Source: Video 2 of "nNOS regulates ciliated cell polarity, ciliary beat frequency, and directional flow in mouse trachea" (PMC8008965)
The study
The authors examine the role of neuronal nitric oxide synthase (nNOS) in the multiciliated cells lining the mouse trachea. They use freshly dissected tracheas, cut lengthwise and flattened, from wild-type and nNOS-null (nNOS KO) mice, and film cilia and fluid flow live with and without drugs.

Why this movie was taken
It is part of the live tests of a chemical nitric oxide donor, NOC7 (10 µM in the text), on explants lacking nNOS. Two panels are shown side by side: left, nNOS KO; right, nNOS KO + NOC7. Green: cilia, stained live with Alexa 488 wheat germ agglutinin. Red: 0.2 µm fluorescent beads added to the medium to trace fluid movement. Such recordings were typically made at 65 frames per second for 5–10 s; the printed clock runs from 00:00 to 06:36 "sec", probably seconds and hundredths. Scale bars 10 µm.

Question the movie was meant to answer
How do cilia and beads move in trachea lacking nNOS, and is there any difference when NOC7 is present?

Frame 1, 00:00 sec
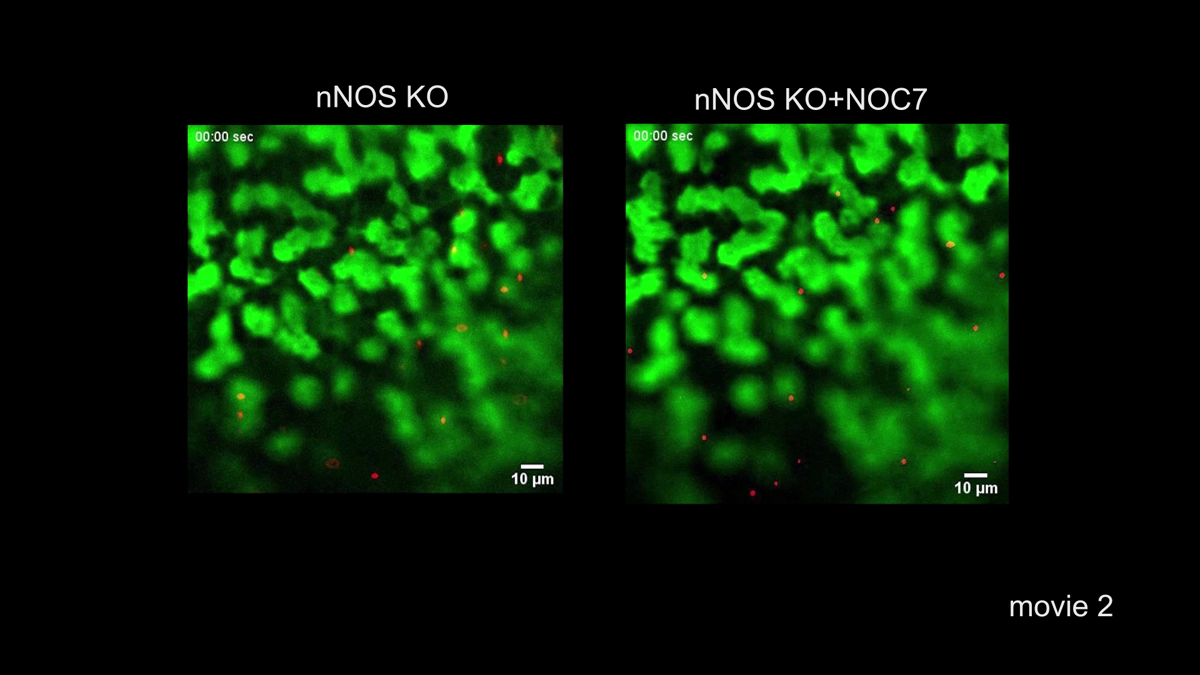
The multiciliated cells of the mouse tracheal lining carry dense tufts of motile cilia, which wheat germ agglutinin marks by binding sugars on their surface. The tufts form islands and short chains, each cell's tuft roughly 10 µm across; the unlabelled gaps between them are probably occupied mostly by non-ciliated cells such as secretory club cells. Normally, dynein motors powered by ATP bend each cilium, and cells aligned by planar polarity beat in a shared direction, driving fluid and mucus toward the larynx. In other airway preparations, nitric oxide can speed beating through soluble guanylyl cyclase, cGMP and protein kinase G. These cells lack nNOS, so the experiment asks whether NO supplied by NOC7, which releases it spontaneously, changes beating or transport.

At the start, ciliated cells are abundant in both conditions, so any defect here is not a gross absence of cilia. The tuft pattern nearly matches between panels, suggesting the same patch was filmed before and after the donor. Tufts blur toward one corner, probably because the explant slopes out of focus. Scattered single beads lie over and between tufts, at different heights in the fluid. One frame cannot reveal beating or flow; bead displacement will have to show that.

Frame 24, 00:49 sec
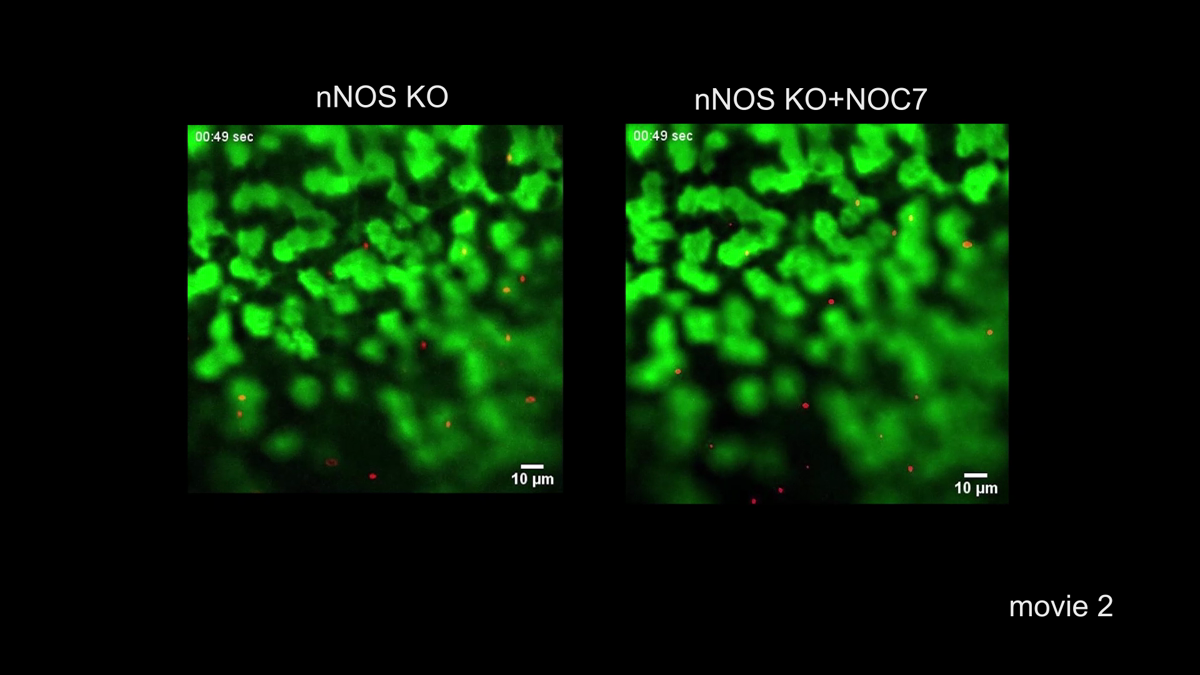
Fluid moves faster over the nNOS-null epithelium when NOC7 is present, and its cilia beat faster too. Over 49 clock counts, about three-quarters of a second if each count is one frame at 65 per second, beads over the donor-treated cells travel roughly 3 to 22 µm (median about 7 µm), mostly in a shared direction along the tissue plane. Without donor the median is under 2 µm, several beads barely shift and the fastest covers about 6 to 7 µm, although the drift is broadly in the same direction. The net heading of transport is therefore kept without nNOS; whether every cell is aligned cannot be told from beads.

The untreated cilia are not paralysed: tufts change outline while their cells stay put, going through about one and a half cycles in this interval against about three with donor. NO therefore raises the rate of the strokes, perhaps through cGMP. Bead speed also depends on height above the cilia, so differing depths may account for part of the gap and for the spread within each panel.

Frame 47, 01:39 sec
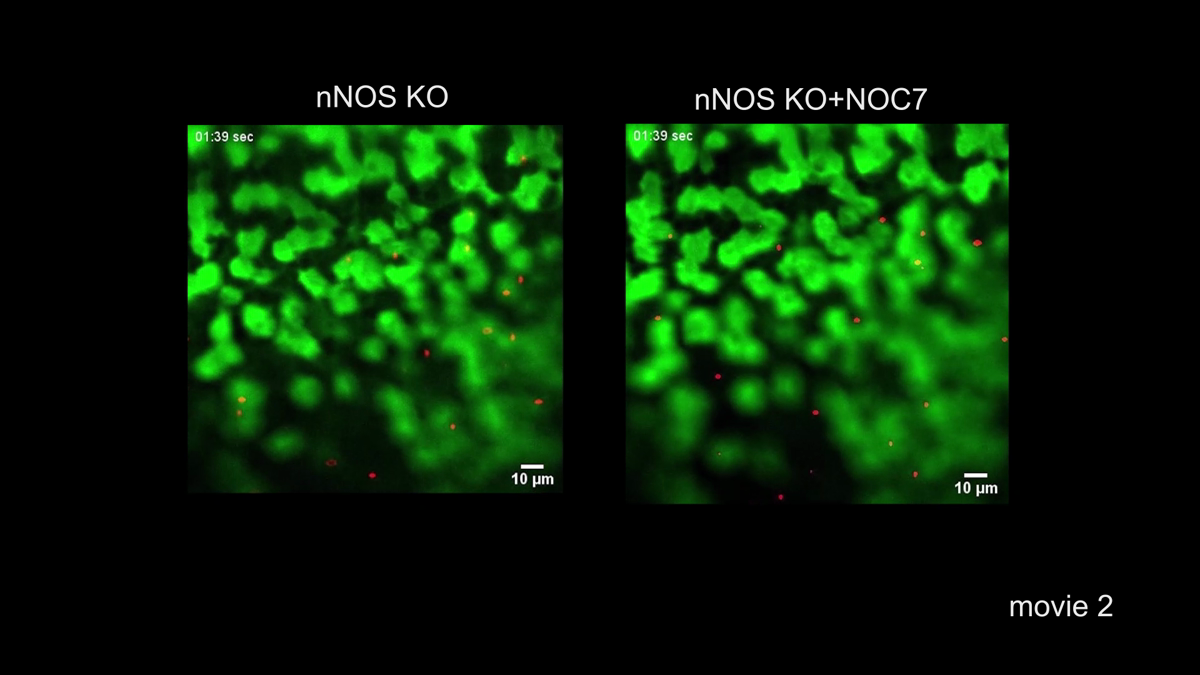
Flow over the nNOS-null epithelium looks patchy without donor, but more continuous and widespread with NOC7. Most untreated beads advance less than about 4 µm and some barely move. However, one bead near the central tufts stalls, then travels about 12 µm late in the interval, and another accelerates beside it. A bead beside a distant tuft jiggles before moving on. These cilia can therefore move beads quickly in places, which weakens the idea of uniformly feeble propulsion; alternatively, mucus or cilia may transiently trap beads.

With NOC7, most beads keep advancing in broadly the same direction, by roughly 3 to 18 µm. The treated tufts again go through about three cycles of outline change while untreated ones complete about two, so NO is still keeping the beat faster. Better coordination could add to the flow, and bead height and adhesion could contribute.

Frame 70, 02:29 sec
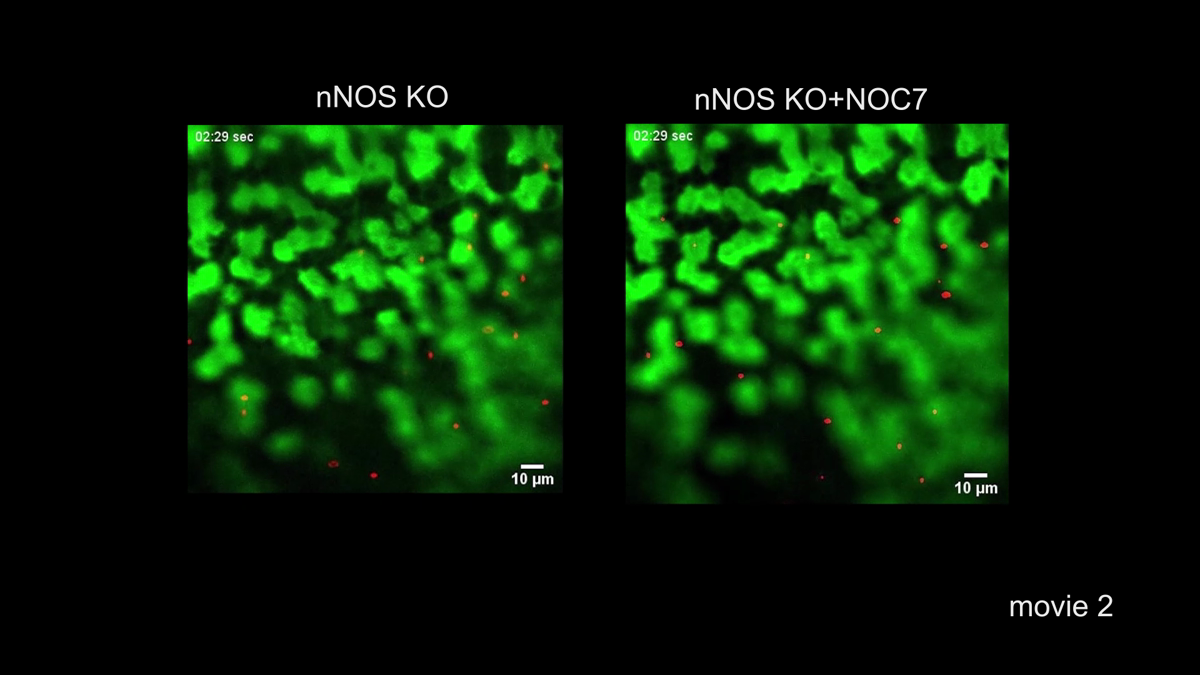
Transport over the nNOS-null epithelium stays weak and uneven without donor, while NOC7-treated cilia sustain flow across most of the same patch. Every bead I can follow with donor advances, from about 3 to 19 µm, and the fastest ones keep a fairly steady pace. Without donor most beads move less than 3 µm, and several over the sloping, blurred tissue hardly move at all.

The exceptions matter. The bead by the central tufts covers about 11 µm, but most of that comes early, then it slows. A neighbour creeps about 6 µm, and another bead near the far edge travels about 10 µm. Local bursts followed by slowing suggest that untreated cilia push effectively only in places or intermittently, or that mucus drags on the beads. Nearby small tufts still change outline, consistent with beating.

NO probably raises beat frequency or recruits more cilia into effective strokes. Bead height, or residual drift after adding donor, could also contribute.

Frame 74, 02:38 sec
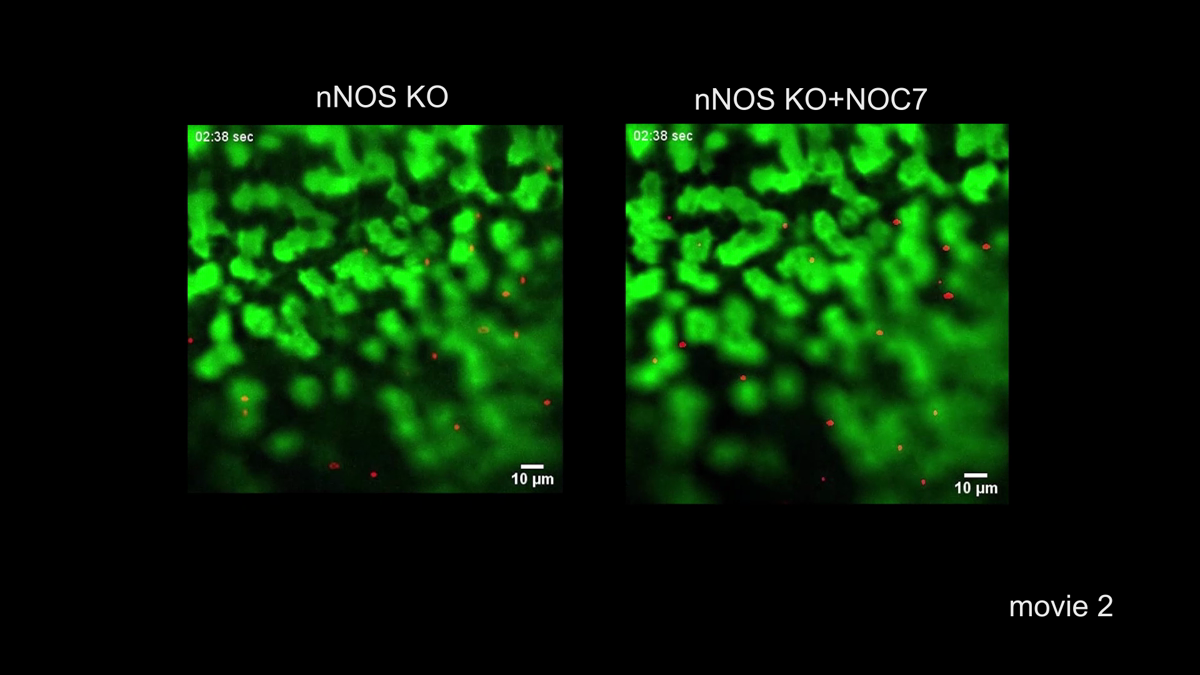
The donor-treated, nNOS-null cilia keep fluid moving at about the same pace as before. The contrast with untreated tissue is modest over this short interval. With NOC7, beads over the sharply focused tufts advance about 2 to 4 µm in the shared direction. The fastest runs onto a ciliated cell's tuft at a steady pace, with no sign of being caught there. Without donor, one bead near the central tufts covers almost 3 µm and its neighbours 1 to 2 µm, while several others stay nearly still. One out-of-focus untreated bead over the blurred tissue slips slightly backward, a step no larger than the thermal jiggling expected of so small a bead.

Transport with NOC7 is not uniform, because beads over its blurred tissue move only about 1 µm or less. Both conditions therefore share a spatial gradient, probably because drive falls with distance from the cilia. NO may strengthen this pattern rather than create a new one. This interval is shorter than one beat of most tufts, so it cannot say whether frequency, stroke or coordination carries the gain.

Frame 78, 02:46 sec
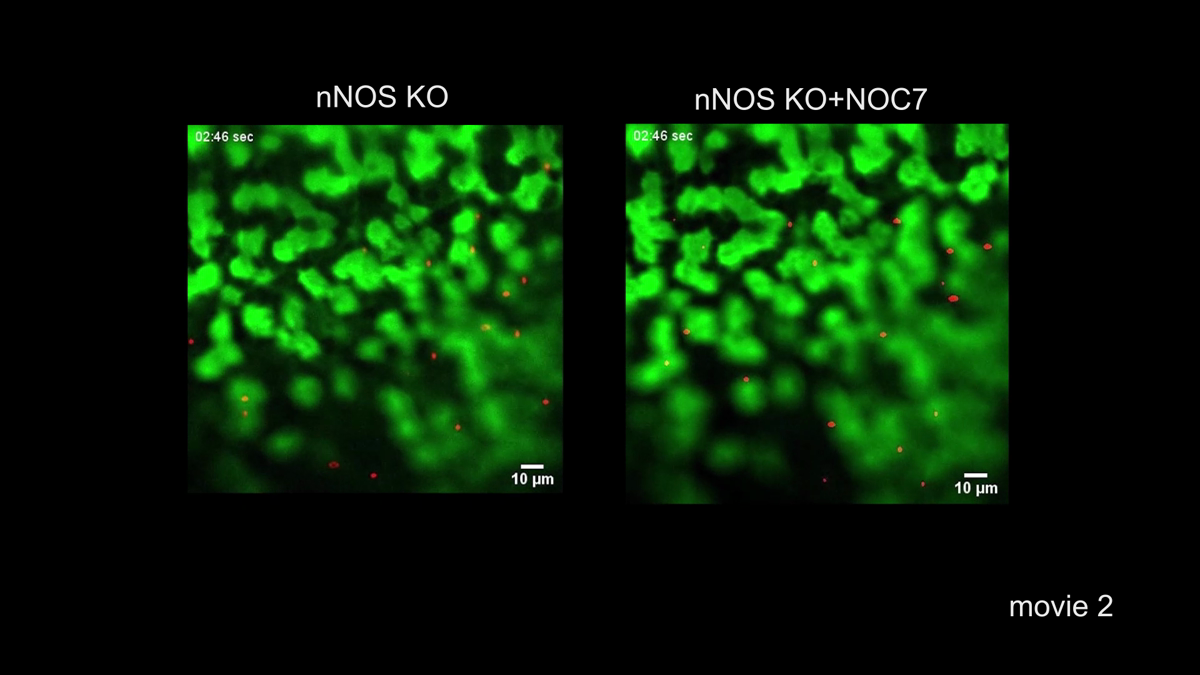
The donor-treated, nNOS-null epithelium still moves fluid faster, but its flow is locally uneven. With NOC7, most beads over sharp tufts advance about 1.5 to 2.5 µm in the shared direction. One speeds up as it crosses a ciliated cell, covering about 5 µm, which suggests it has entered a stronger layer of flow near the beating cilia. About 15 µm away, another bead swerves almost sideways, moves 5 to 6 µm to the edge of a neighbouring tuft, and slows there. It is probably following a local eddy or the current drawn between patches of cilia, though brief adhesion could explain the slowing. A few other treated beads hardly move.

Without donor, most beads shift 1 µm or less and the largest moves are around 2 µm, yet small central tufts keep changing outline. Those cilia are probably beating without producing much net transport nearby. NO therefore seems to strengthen the flow without making it uniform.

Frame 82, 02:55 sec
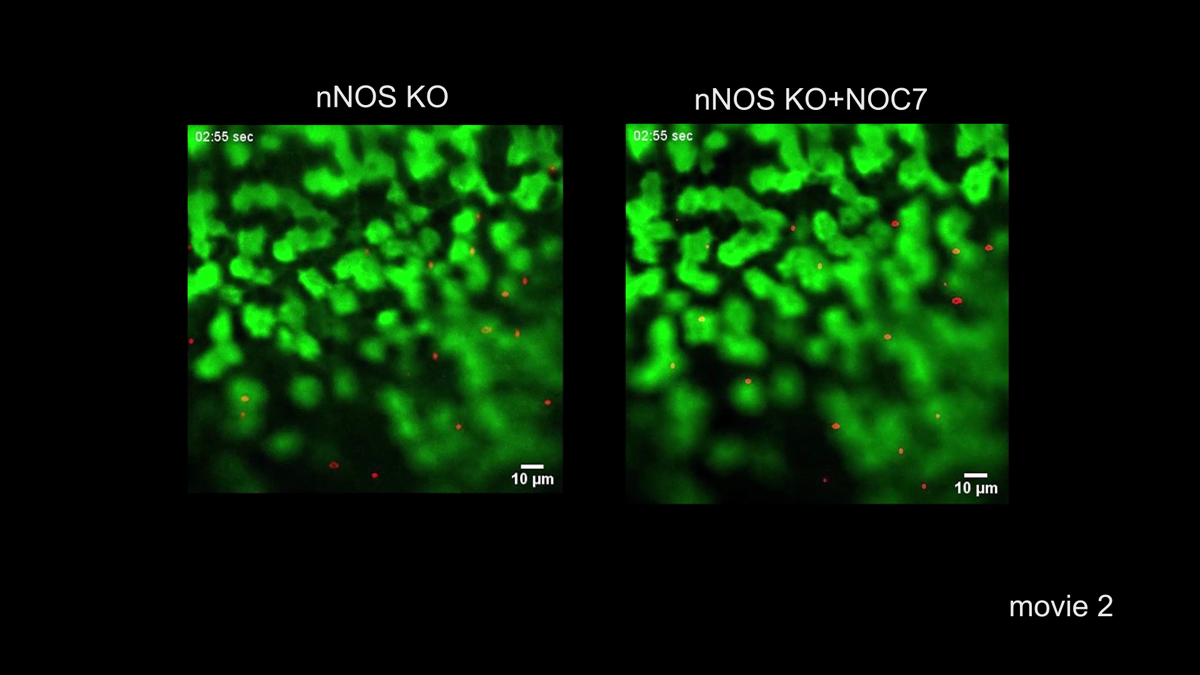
Cilia on one donor-treated cell now capture and sweep along the bead that had slowed at their tuft's edge. It edges about 2 µm closer and pauses. It then accelerates onto the tuft, taking steps of about 3 and then 4 µm, and covers roughly 9 µm in all. The pause was therefore brief, which weakens lasting adhesion as the explanation. The bead may have dropped closer to the beating cilia, where strokes push hardest; the tuft as such is not a special fast lane, since treated beads crossing gaps also advance about 2 µm. Its path remains oblique to the shared direction, so a local current or that cell's own stroke direction probably steers it.

Most other treated beads over the sharper tufts advance steadily by 2 to 3 µm, while those over blurred tissue move about 1.5 µm or less. Without donor, most shift about 1 µm or less. One at the far edge reaches 2.6 µm and another slips back about 1 µm, yet a small central tuft still changes outline, consistent with beating. The NOC7 advantage persists, but bead height still confounds its size.

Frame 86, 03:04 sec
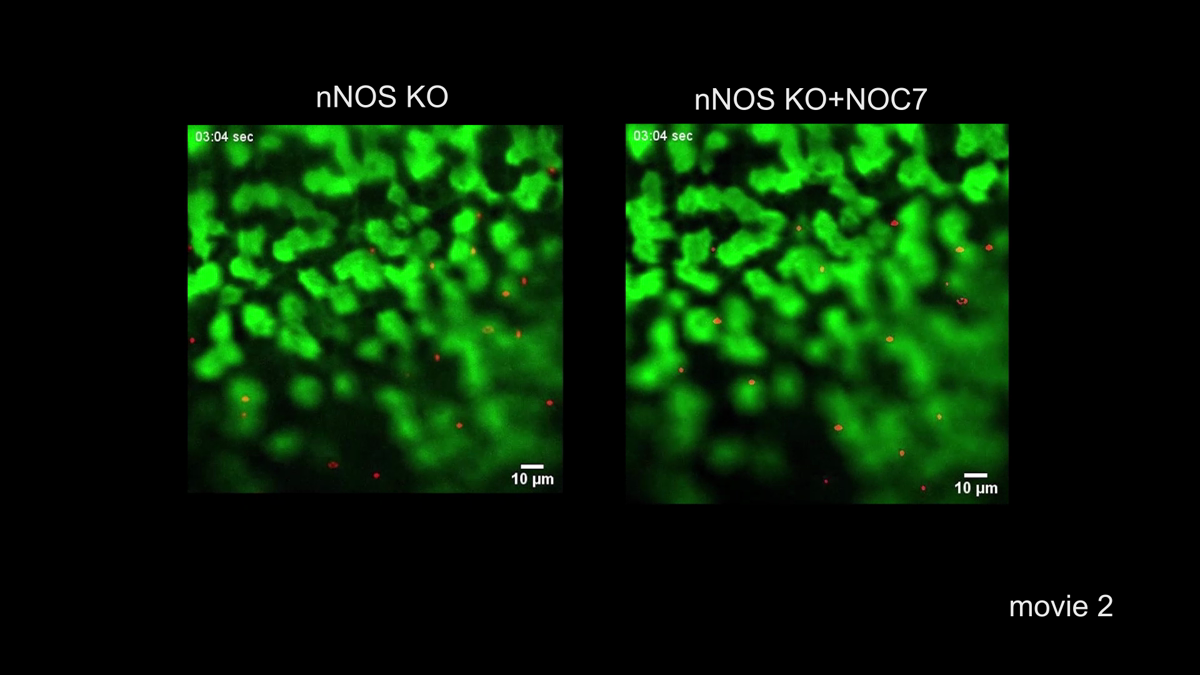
Cilia on the donor-treated cell that caught the bead now pass it across their tuft and toward the gap beyond. It covers about 6 to 7 µm, but slows to under 1 µm per step above the tuft before picking up to over 2 µm as it reaches the far edge. Its path also turns toward the shared direction, so the oblique approach was probably a local current rather than misaligned beating in this cell.

Speed varies within one crossing; alternating strokes, a change in bead height or brief contact could explain that. A neighbouring bead shows the reverse, slowing as it leaves its tuft.

Most other treated beads advance 1 to 2.5 µm, though a few barely move. Untreated beads mostly shift about 1 µm or less, with one central exception at 2.5 µm. Small untreated tufts nearby still reshape visibly, consistent with beating that yields little transport.

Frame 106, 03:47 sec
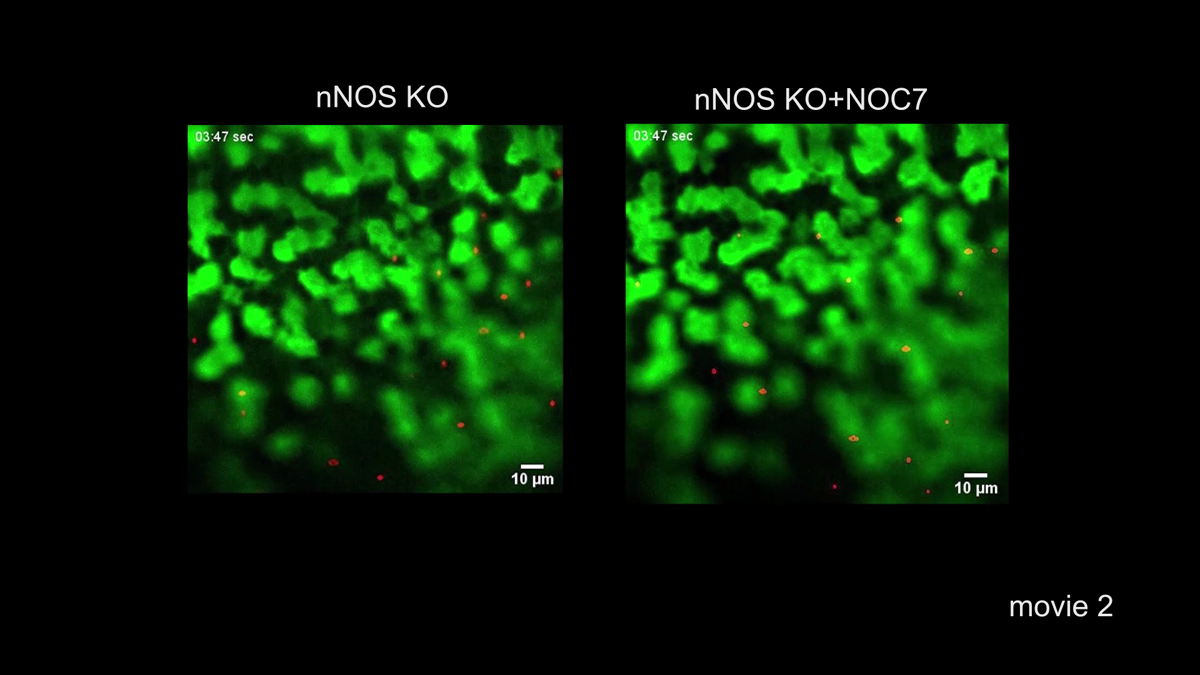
With NOC7, the nNOS-null cilia sustain steadier transport: several beads over or beside the tufts glide about 9 to 14 µm in the shared direction, and most over the blurred tissue cover about 4 to 9 µm. Without donor, most beads move 3 µm or less.

The informative exception is an untreated bead beside the small central tufts. It creeps, stalls with a slight backward slip, then jumps nearly 6 µm late in the interval, reaching about 10 µm in all. The nearby cilia can therefore produce strong local flow, but the bead couples to it intermittently, perhaps through uneven strokes, mucus drag or a change in height. A small tuft nearby cycles between rounded and hooked outlines about once every 30 clock counts, roughly twice a second if the counts are 65ths, as expected of slow, regular beating.

Three other untreated beads drift 1.5 to 3 µm off or against the main direction. Steps of that size are what diffusion alone would give such small beads here, so they mark places with little flow rather than a return current. NO makes propulsion stronger or more continuous, though bead height still limits the comparison.

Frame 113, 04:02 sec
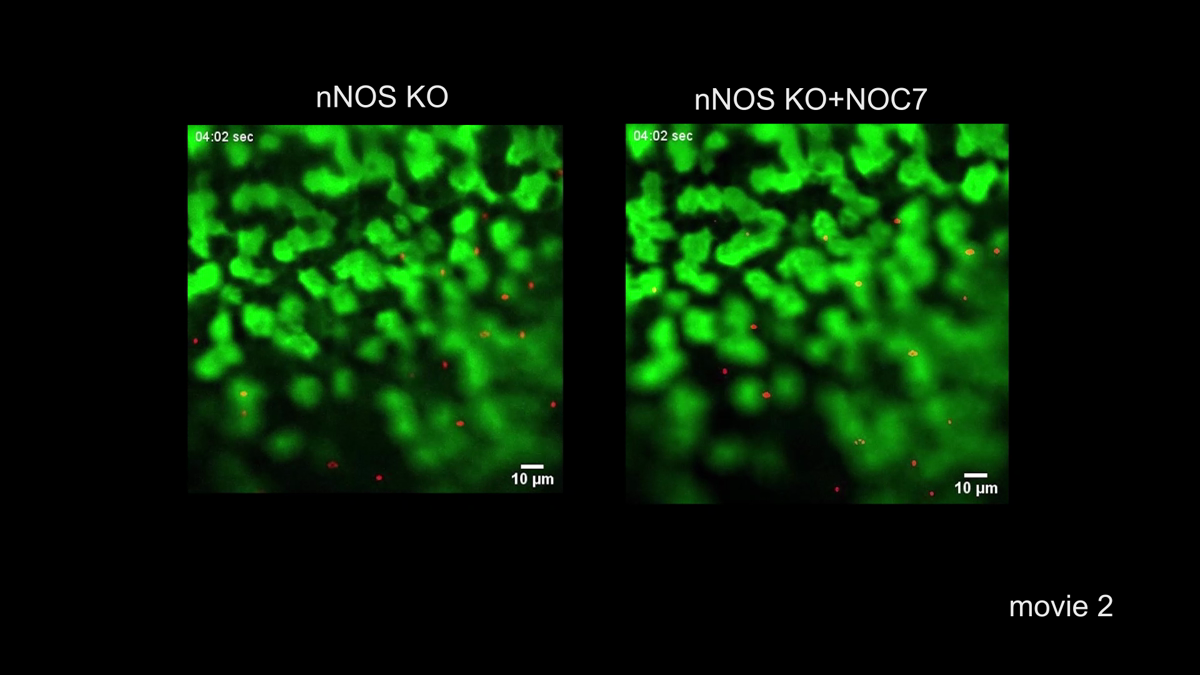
The nNOS-null cilia still move fluid more effectively with NOC7, but even the supplemented tissue has intermittent and quiet spots. Many donor-treated beads advance 3 to 5 µm in the shared direction, whereas most untreated beads shift less than about 1.5 µm. The exceptions without donor remain near the small central tufts, where two beads advance roughly 2 and 3.5 µm and a nearby tuft reshapes, consistent with beating that is effective in that neighbourhood.

One treated bead on a sharply focused tuft creeps, surges for most of its 7 µm, then stops. This resembles the untreated stop-and-go motion, so intermittency is not unique to cells lacking NO; changing height or brief contact with cilia or mucus could produce it. Three other treated beads stay almost in place, one only jiggling, while several over blurred tissue advance about 3 µm. Distance from the focal plane alone therefore does not explain the slow spots. NO probably raises overall drive, while local cilia and adhesion shape each path.

